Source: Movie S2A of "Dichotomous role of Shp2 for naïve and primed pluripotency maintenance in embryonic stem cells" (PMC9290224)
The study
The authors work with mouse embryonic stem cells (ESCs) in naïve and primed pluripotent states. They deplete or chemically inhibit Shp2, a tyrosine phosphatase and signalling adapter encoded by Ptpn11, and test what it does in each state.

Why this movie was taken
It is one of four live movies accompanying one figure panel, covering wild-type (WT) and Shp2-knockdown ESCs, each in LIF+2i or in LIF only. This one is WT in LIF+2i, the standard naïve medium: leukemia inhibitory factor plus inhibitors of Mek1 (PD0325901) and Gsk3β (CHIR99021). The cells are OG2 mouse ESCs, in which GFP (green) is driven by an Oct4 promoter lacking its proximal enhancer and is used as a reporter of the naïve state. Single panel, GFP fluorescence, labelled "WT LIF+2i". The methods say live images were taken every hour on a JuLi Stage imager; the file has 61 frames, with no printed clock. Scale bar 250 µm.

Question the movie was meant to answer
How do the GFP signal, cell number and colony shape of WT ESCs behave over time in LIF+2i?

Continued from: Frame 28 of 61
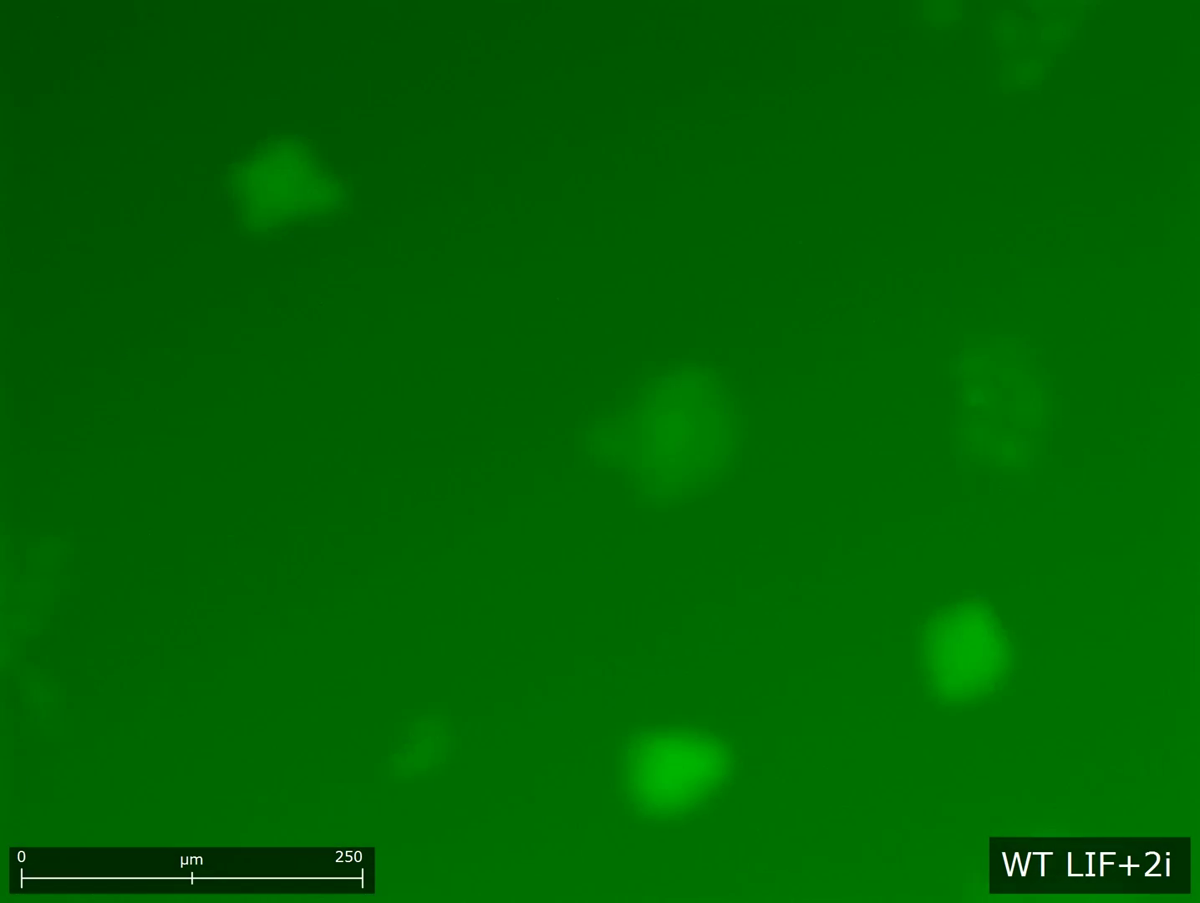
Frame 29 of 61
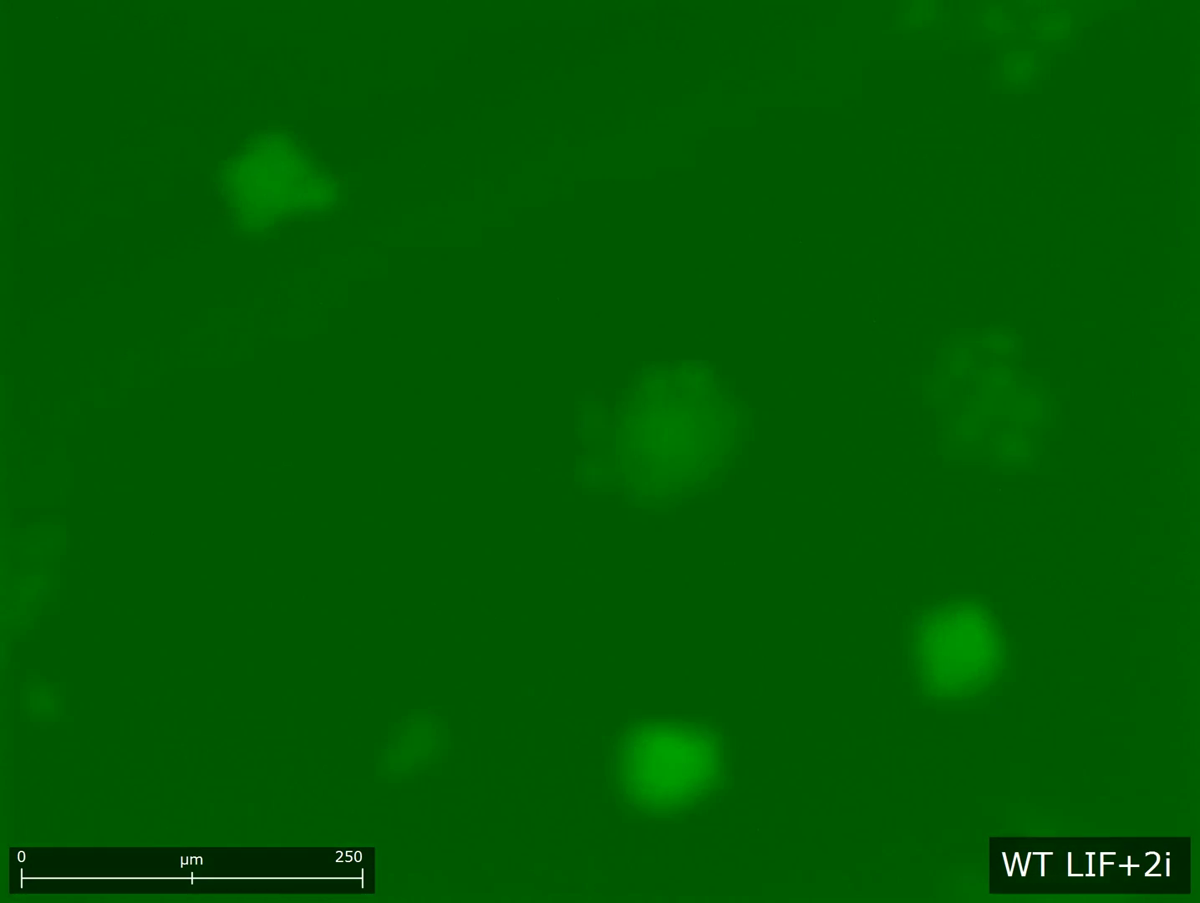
The WT ESC colonies stay attached and cohesive over this hour, with no clear growth and no biological loss of GFP. The background falls only partly and stays about half again above its level two hours earlier, while the colonies' excess over it hardly changes. The rise was therefore not a momentary flash, which supports fresh, autofluorescent medium rather than a passing change of illumination. All colonies again shift together by about 5 µm, which is stage or plate movement rather than migration.

The looser groups show the most structure. The topmost group resolves into several rounded, roughly cell-sized bodies, and similar small units reappear beside the central dome, so its looser arm persisted through the blurred frame. The right-hand patch reaches perhaps 15 µm further on one side, probably by cell spreading, although its faint edge is hard to place. The two brightest colonies remain compact, which fits stronger cell–cell cohesion there.

At the left edge, a faint cell-sized body now stands clear of its colony, but the intense body seen two hours ago has not returned. That cell probably re-spread or was lost.

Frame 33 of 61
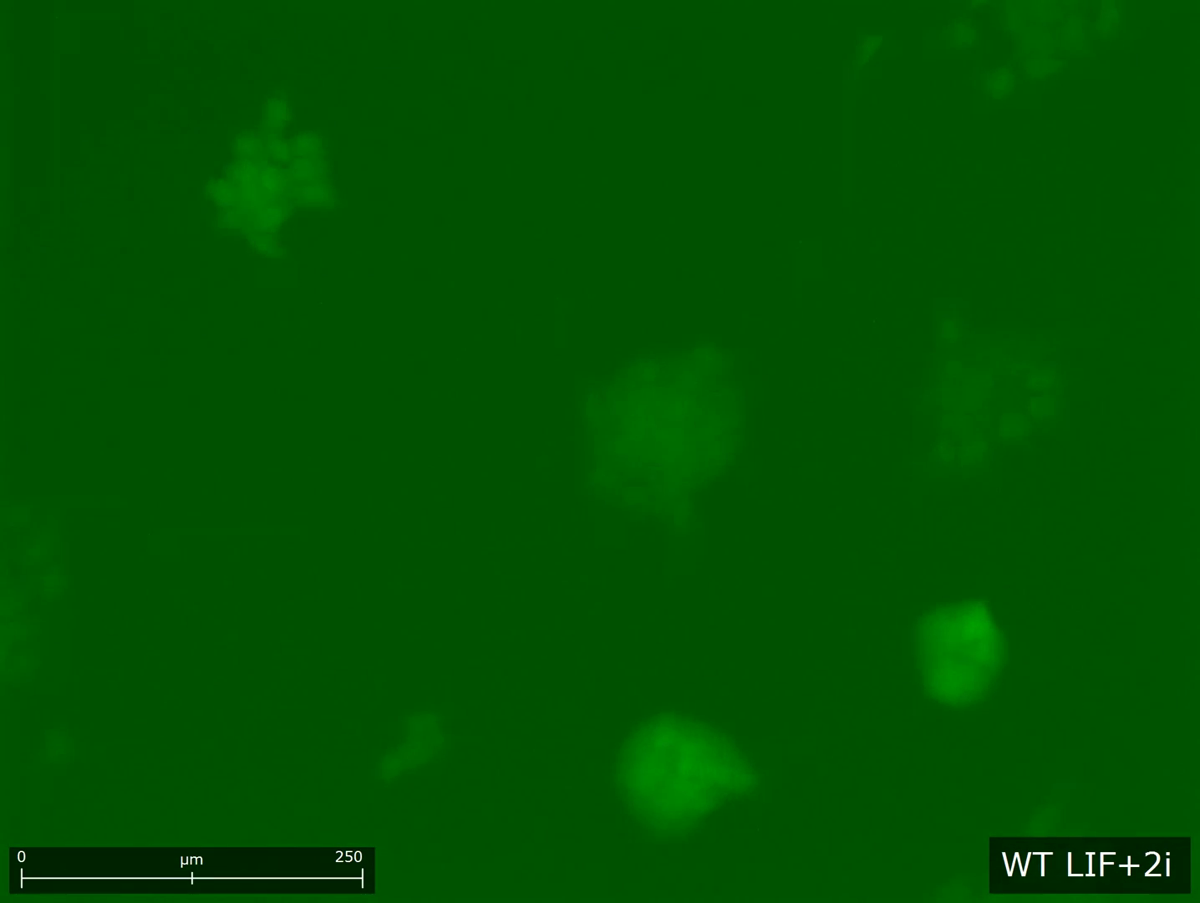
The upper-left ESC colony loosens from a compact mass into individually visible cells. Within an hour, several intense round bodies, roughly 10–15 µm across, appear along one side, then around more of its margin. They fade as the colony opens into a lobed patch about 95 by 115 µm. This comes about 14 hours after the colony last showed intense round bodies, close to the 12–14 h doubling reported for serum-grown ESCs (PMC5658514), so related cells may be dividing nearly together. Local detachment or blebbing remains possible, and handling two hours earlier could have contributed, but renewed spreading argues against wholesale death. The colony's total GFP keeps rising, so the accompanying dimming reflects thinning rather than reporter loss.

The right-hand patch shows bright rounded cells at the same time, and the central colony shows shifting round bodies that blend back in as it broadens. The lower bright colony expands to about 100 by 90 µm with a pointed extension, while the right-hand bright colony barely grows. Near the topmost group, a small elongated unit moves away by roughly 40 µm, probably a migrating cell. Thus, cohesion varies even in LIF+2i, while GFP persists.

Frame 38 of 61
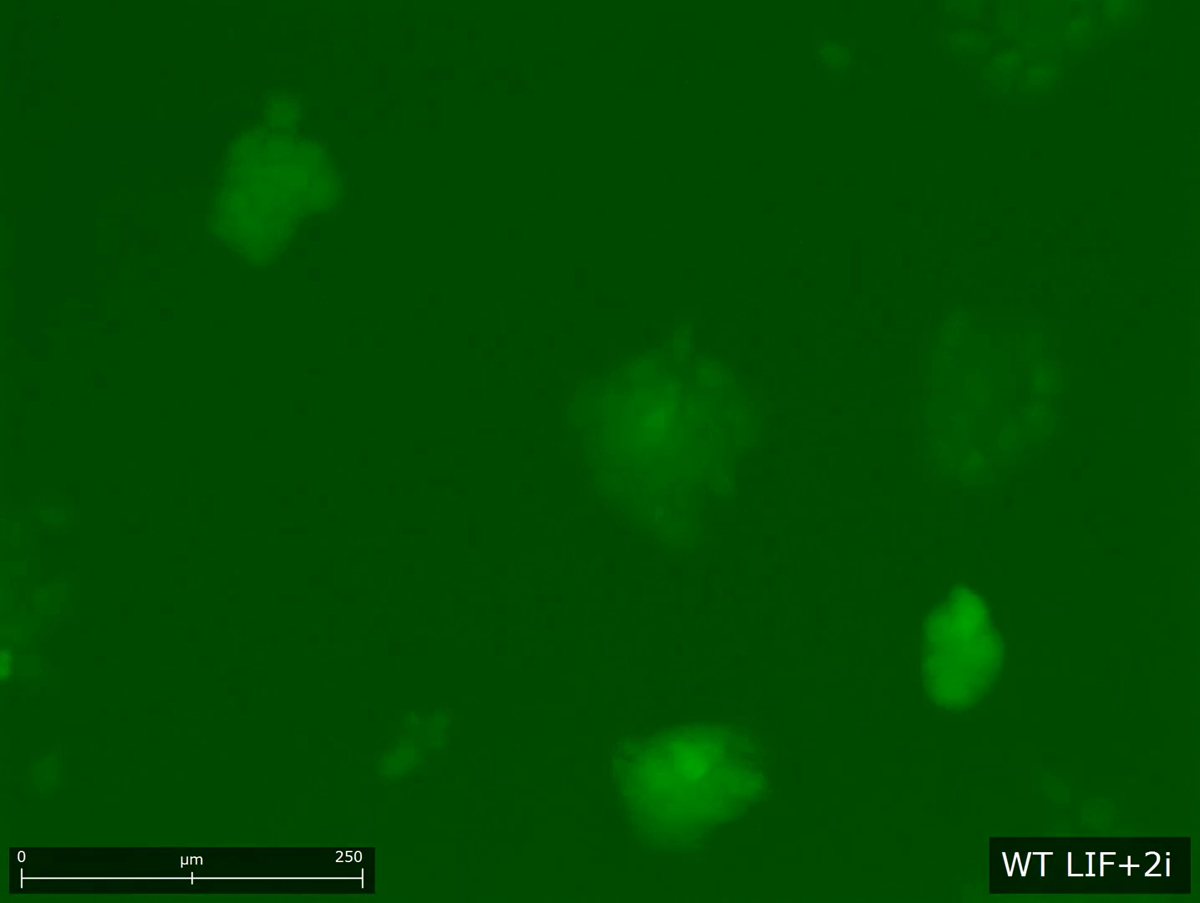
The WT ESC colonies loosen and re-seal at different hours within this interval, which points to local cell behaviour rather than a single shared disturbance. The upper-left colony, open at first, shows two intense small bodies and a gap for an hour, then closes into a smoother mass of similar size with one rounded cell at its edge. A cell separated from its lower margin for about two hours also rejoins it. Restored cadherin adhesion and cortical tension would explain this, and the recovery argues against lasting dissociation.

The lower colony then frays, first along its upper margin and later at both sides, before partly blending back. The central colony shows bright marginal bodies for about two hours while broadening to roughly 135 µm. Mitotic rounding, blebbing and dying cells all remain possible for these bodies, as none can be followed through cleavage.

The brightest colony mainly elongates, from about 80 to 90 µm, as it narrows, so its shape changes more than its area. The small unit near the topmost group moves another 25 µm away, supporting migration. GFP persists in all colonies.

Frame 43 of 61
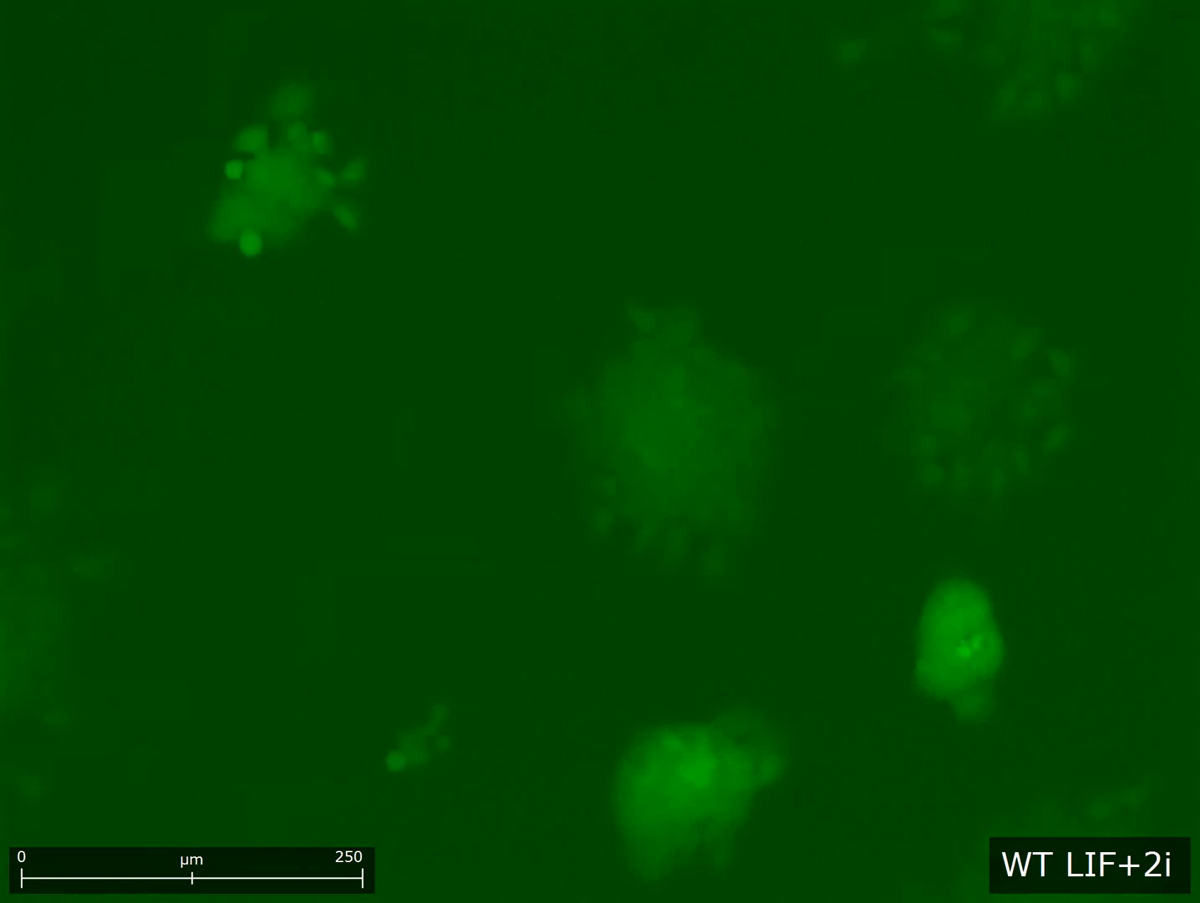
The brightest WT ESC colony, compact until now, goes through the loosen-and-reseal cycle seen elsewhere. It notches along one side, exposes several intense cell-sized bodies over the next two hours, then closes within an hour into a smooth mass with a small basal bud, about 105 µm long. This recovery again fits renewed cadherin adhesion, with mitotic rounding as one possible trigger. Tiny bright specks then appear inside it in the last hour and could be fragments of dying cells, so some loss may accompany growth.

The upper-left colony does the reverse: one rounded cell appears, then about eight surround a reduced core an hour later. This second such episode starts about 12 hours after the first, again close to one ESC cycle.

The topmost group gives the best evidence of division so far. Of two neighbouring marginal cells, one becomes two equal, touching bright bodies, and an hour later these are gone while the other has become a similar pair. In the last hour at least three dimmer cells occupy that margin where two had been.

The lower colony reaches roughly 125 µm across and the central one about 145 by 200 µm, with a fringe of individual cells, while the right-hand patch widens into many small, faint cells. Expansion with more resolvable cells favours proliferation alongside flattening, and GFP persists throughout.

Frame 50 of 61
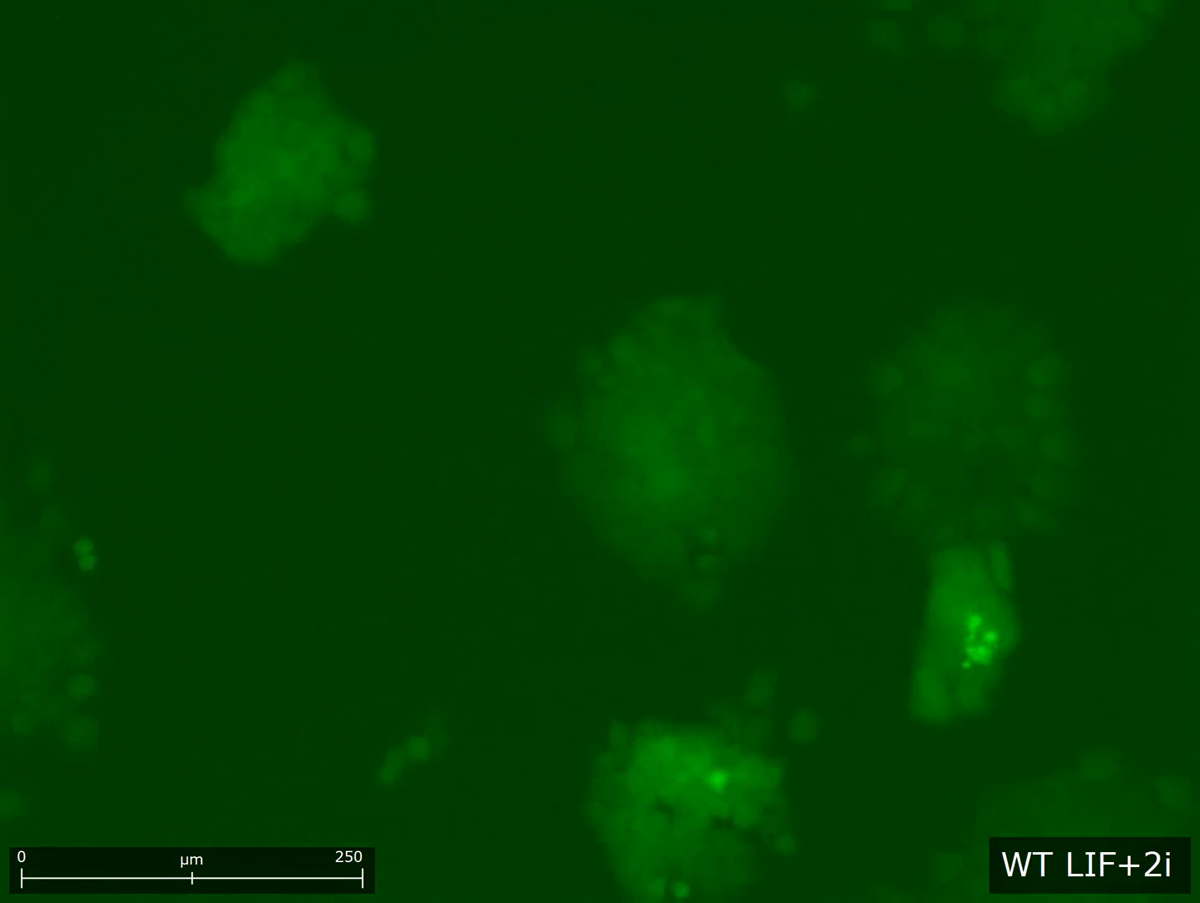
The WT ESC colonies keep enlarging, now with clearer signs of both division and cell loss. The small unit wandering from the topmost group gives the best division sequence yet: for one hour it is two equal bright bodies, which then dim, spread and separate as two cells. Within about three hours the daughters are roughly 60 µm apart, one elongated and migrating, the other back beside the topmost group. A similar touching pair now lies beside the left-edge colony.

The brightest colony exposes one rounded, GFP-rich cell, then two bright bodies on the same flank. Within an hour, a cluster of intense specks only a few micrometres wide replaces them and persists. This fits apoptotic fragmentation, although the link to those cells is inferred. The colony still lengthens to about 130 µm and dims, probably by flattening, but its total GFP stops rising in the last few hours, as cell loss would predict.

The lower colony loosens abruptly into rounded cells, then flattens to about 145 µm, retaining gaps and strays. The upper-left colony re-seals and stays closed for hours. The right-hand patch expands until its edge meets the brightest colony. GFP persists throughout, with no coordinated reporter loss.

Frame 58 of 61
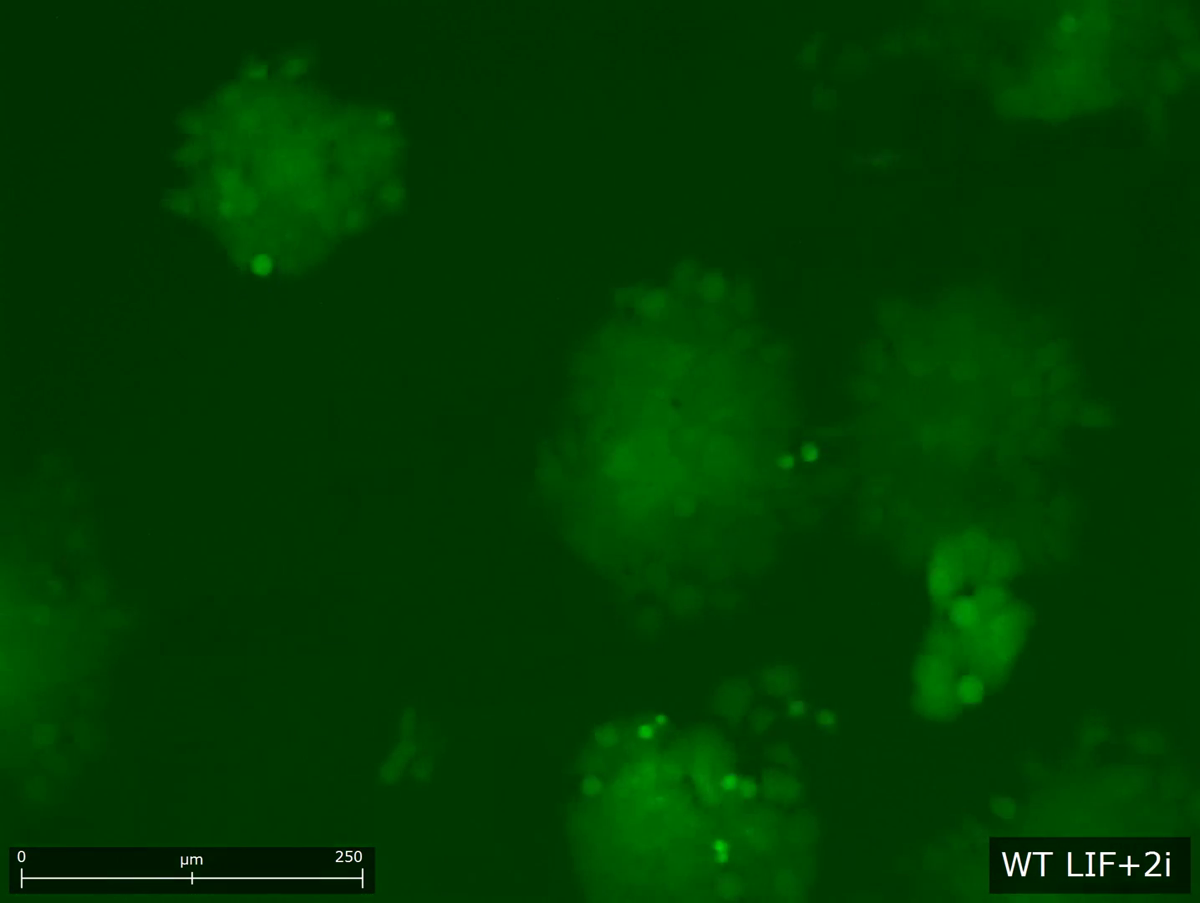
The ESC colonies keep expanding through what now looks mainly like division, with rounding clustered within a few hours in several colonies and some local cell loss. In the right-hand patch, bright rounded cells appear on one flank, occupy the other an hour later, then largely vanish without leaving holes. Such brief, shifting rounding favours mitosis, since dying cells should leave debris. Two separated, similar bodies beside the central colony are probably new daughters, though cleavage is not seen.

The brightest colony's specks mostly clear within about three hours, leaving a small dark hole that later closes. Apoptotic debris being shed or engulfed, then neighbours filling the gap, would explain this. The colony then opens abruptly into rounded cells.

The upper-left colony begins a third loosening, about 12 hours after its second, at nearly the same time as the rounding in the right-hand patch and topmost group. Division waves among related cells would explain both the interval and the overlap. The colony reaches about 170 µm across, while the lower colony widens to roughly 175 µm and gains loose cells beside it. The central colony nearly meets the right-hand patch. GFP persists in all colonies, consistent with sustained naïve identity, although its stability could mask recent silencing.

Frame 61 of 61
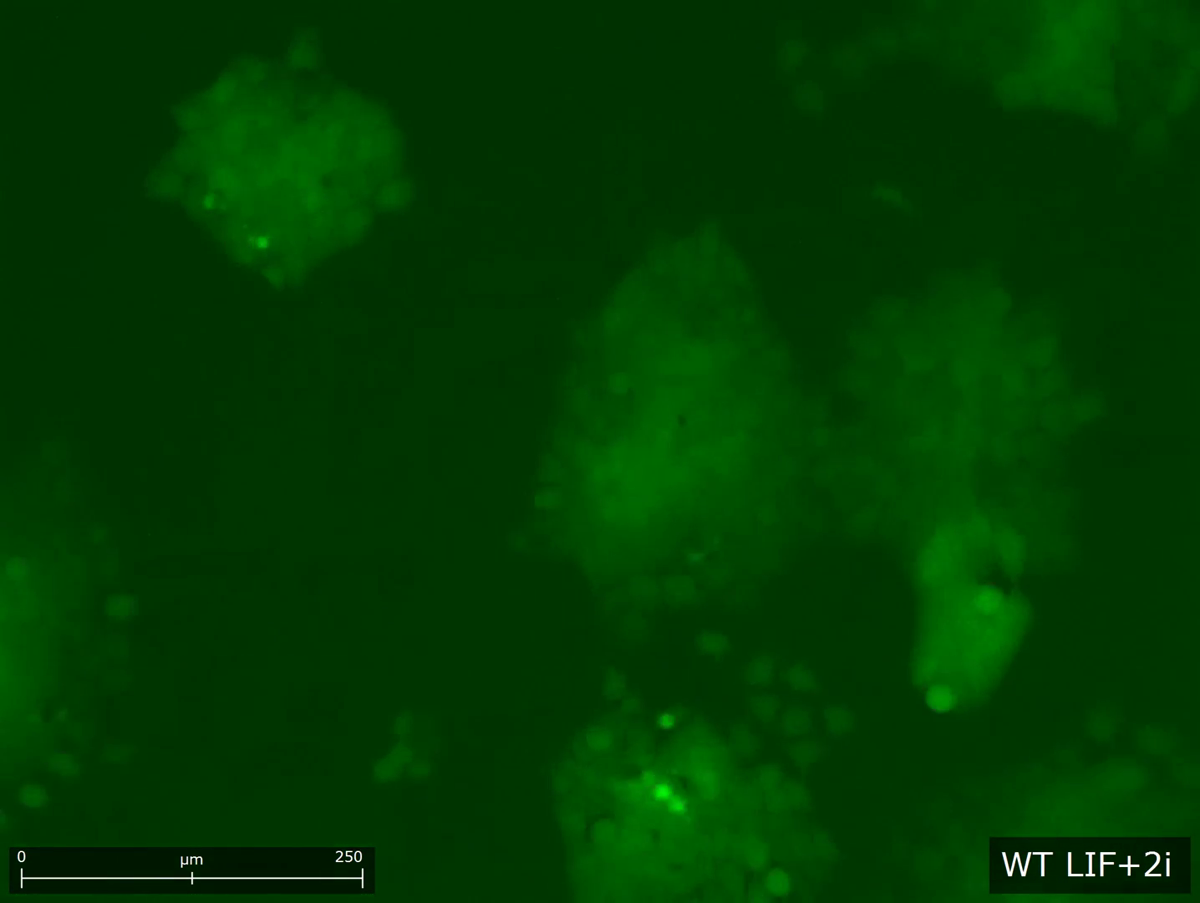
The WT ESCs finish the movie still proliferating, with mitosis and cell death now easier to tell apart. On the brightest colony's flank, one intense round cell becomes two equal, touching bodies an hour later, then both are gone from that flank within another hour as the colony largely re-seals. This is a clear rounding, cleavage and probable rejoining sequence inside a colony. In the upper-left colony, a rounded marginal cell instead gives way to tiny, intense specks that persist for two hours while the colony closes around them, fitting apoptotic fragmentation. Persistent bright specks in the lower colony are probably debris too.

Beside the lower colony, small bright cells dim and spread, and the loose group grows to about ten cells by division, migration or both. The central colony, now roughly 215 by 300 µm, merges at its faint edge with the right-hand patch.

Over about 60 hours, small clumps became broad colonies of many cells in LIF+2i. GFP persists in all of them. Since about 10 h the total GFP of the central, upper-left and lower colonies has risen at least tenfold, so new cells keep making reporter. This supports maintained naïve identity, although expression cannot be read cell by cell.

